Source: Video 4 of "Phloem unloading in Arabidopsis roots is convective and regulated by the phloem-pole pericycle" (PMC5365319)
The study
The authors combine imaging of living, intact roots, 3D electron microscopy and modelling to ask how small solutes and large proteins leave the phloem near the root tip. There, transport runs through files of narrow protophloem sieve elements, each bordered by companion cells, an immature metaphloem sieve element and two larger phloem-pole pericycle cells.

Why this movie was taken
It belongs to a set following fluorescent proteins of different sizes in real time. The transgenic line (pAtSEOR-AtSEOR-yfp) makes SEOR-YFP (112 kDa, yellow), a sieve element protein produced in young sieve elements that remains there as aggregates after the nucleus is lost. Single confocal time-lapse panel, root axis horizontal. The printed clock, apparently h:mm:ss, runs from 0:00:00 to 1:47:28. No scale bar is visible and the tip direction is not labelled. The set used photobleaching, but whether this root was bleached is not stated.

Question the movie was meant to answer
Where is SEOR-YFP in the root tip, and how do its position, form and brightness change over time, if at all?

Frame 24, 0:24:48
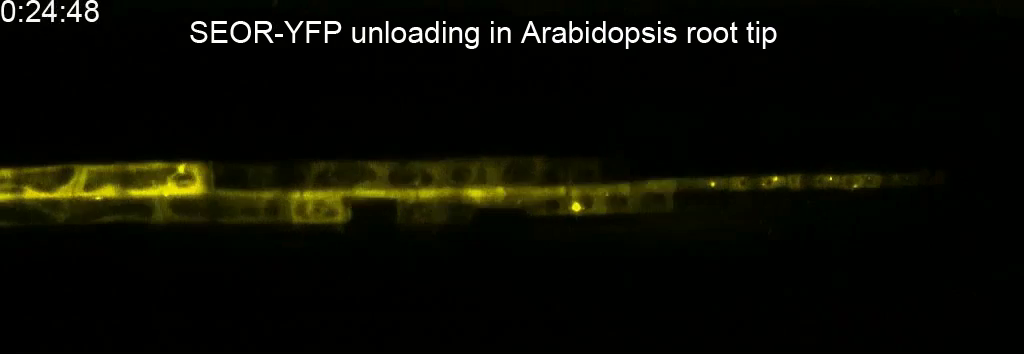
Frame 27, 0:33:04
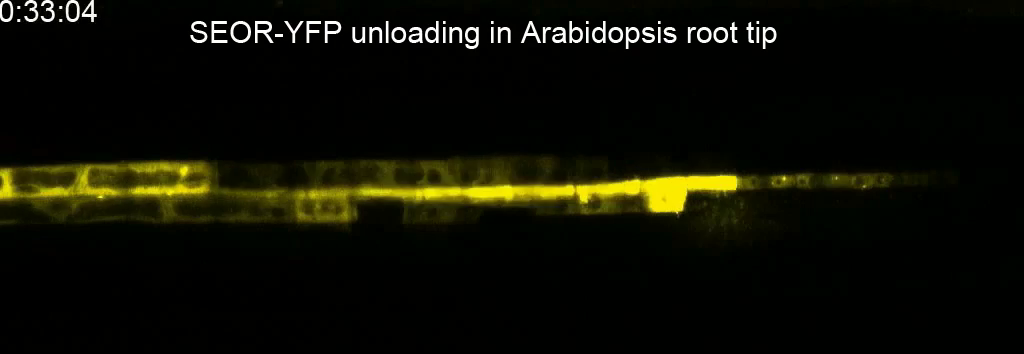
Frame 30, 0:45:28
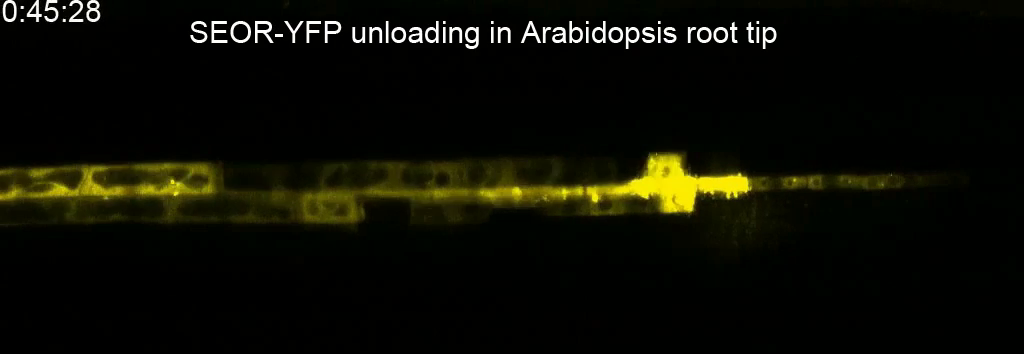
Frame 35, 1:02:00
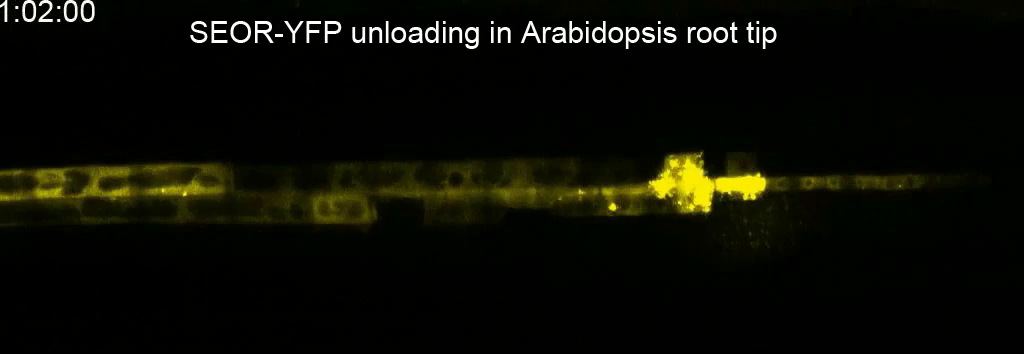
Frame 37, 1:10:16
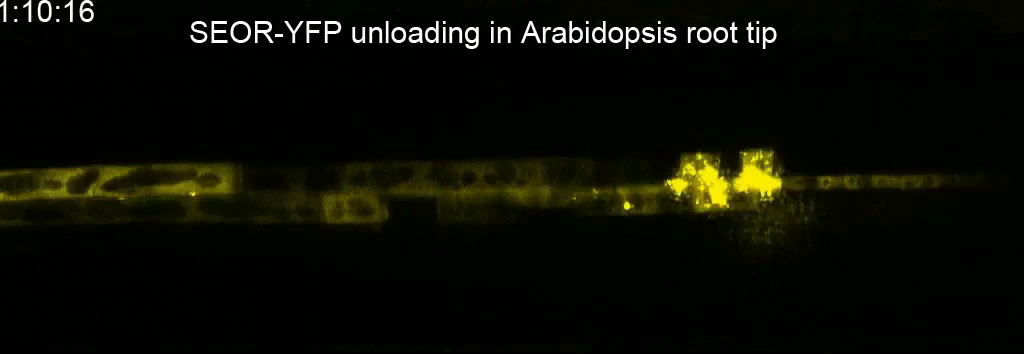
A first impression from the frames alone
A 112 kDa fusion appears to leave the sieve tube in discrete bursts that fill single cells. Seen: one wide cell goes from dim to saturated between 0:24:48 and 0:28:56. Others fill by 0:45:28 and by 1:06:08, while neighbours along the files stay dim. Known: proteins this large are not expected to pass simple plasmodesmata. Inference: intermittent, wide-aperture transfer directly from the sieve element. Steady leakage or local synthesis fits poorly with filling one cell within a single interval.

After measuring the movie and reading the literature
Large phloem protein fills single root cells abruptly
In one filmed root, a large sieve-element protein travelled down the food-conducting tube as a transient pulse and brightly filled three neighbouring cells one after another, which the paper itself already reports as "batch unloading".

What could not be tested comes first: recipient viability, closure of plasmodesmata for this protein, and a balance of tube loss against cell gain, since bright structures are clipped. The count is three bright fills in one root during one pulse.

The event is real. Near the root tip, SEOR-YFP appears along the central tube at 0:24:48. One interval later the terminal sieve elements and one wide cell are at the display ceiling. A second wide cell, opposite, saturates at 0:45:28 and a third, nearer the tip, at 1:06:08. A step detector finds only three gains above 100 units in the whole movie, at these three cells. The next cells along both files stay dim; a fourth, under the terminal element, takes a faint share.

Two things narrow the first reader's account. First, the tube's own signal climbs about fourfold, peaks at 0:33 and is back near baseline by 0:50. Delivery came as a pulse, so bursts need not mean pores opening and closing. Two fills fall within the pulse; the third comes about 16 minutes after the upstream tube dimmed, beside a terminal element that is still saturated, and during a jump in tissue movement. Second, all three cells were faintly filled before they jumped, so some graded entry precedes the burst. The data support transfer from sieve element into single touching cells; gating and aperture are inferred.

The other movies help only partly. Free GFP in Video 3 also enters scattered single cells; one wide cell steps up abruptly, another rises gradually. In Video 2, the same SEOR-YFP line adds wide cells at the tip-ward edge, without a visible tube pulse, and my step measurement fails there because aggregates move.

The finding is the paper's headline. Abstract and Results name it batch unloading, and Figure 5 prints frames of this movie with arrows on these cells. Cell identity rests on cross-sections and a companion-cell marker, and grafts make local synthesis unnecessary. The callose experiment in Figure 6 used a small dye, so it does not test this protein. A later review repeats the idea and calls regulation unknown.

What is left is a modest question: how far pulsing reflects delivery down the tube rather than gating at the wall. Faster, unsaturated imaging of tube and recipients together would answer it; one clipped movie cannot.

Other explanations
1. Supply pulse alone sets the timing. For: first fill falls at the pulse's arrival and the second by its end (2 of 3). Against: cells along the same filled tube end saturate 16-37 min apart, and the third saturates about 16 min after the upstream tube dimmed, beside a still-clipped terminal element. About 40% as main timer; it does not explain which cell fills.
2. Developmental opening of new plasmodesmata as cells join the unloading zone (the authors' reading of Video 2). For: 3 of 3 recipients are at the tip-ward edge. Compatible with the main explanation; about 40%.
3. Local synthesis. Against: near-zero to clipped within two intervals, and the graft result. Below 3%.
4. Injured recipients or rupture of the sieve-element wall. For: a movement jump at the third fill, aggregates afterwards. Against: cell outlines and confinement persist; aggregates also occur in Video 2 and Fig 4. No viability test. About 8%.
5. Focus or plane change. Below 3% for the first two fills, about 8% for the third.

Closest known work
PMC5365319 (opened): source and nearest; same movie, same cells, same reading. Left over: traces of tube and cells showing one tube pulse, a faint phase before each jump, and a late third fill.
PMC7210759 (opened, passages): review repeating batch unloading via funnel plasmodesmata, regulation unknown; it credits Stadler et al. 2005 with GFP fusions confined beside the protophloem.
PMC8879574 (opened, passages): heat-induced callose inhibits unloading at this interface; cites batch unloading; no protein time-lapse in the passages read.
Other search hits were seen only as titles and abstract openings.

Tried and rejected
Whole-image registration underestimated drift when the bright zone appeared, so ROIs were tied to the terminal edge. A minimum-pixel search for nuclei hit cell corners and was discarded for printed pixel values. The automatic edge finder for Video 2 failed (edge at 0-1 throughout) and the step detector there was swamped by moving aggregates, so neither counts for or against. Mass balance abandoned because of clipping. The brightness drop between frames 16 and 17 under an unchanged clock was not read as photobleaching; it is probably encoding.

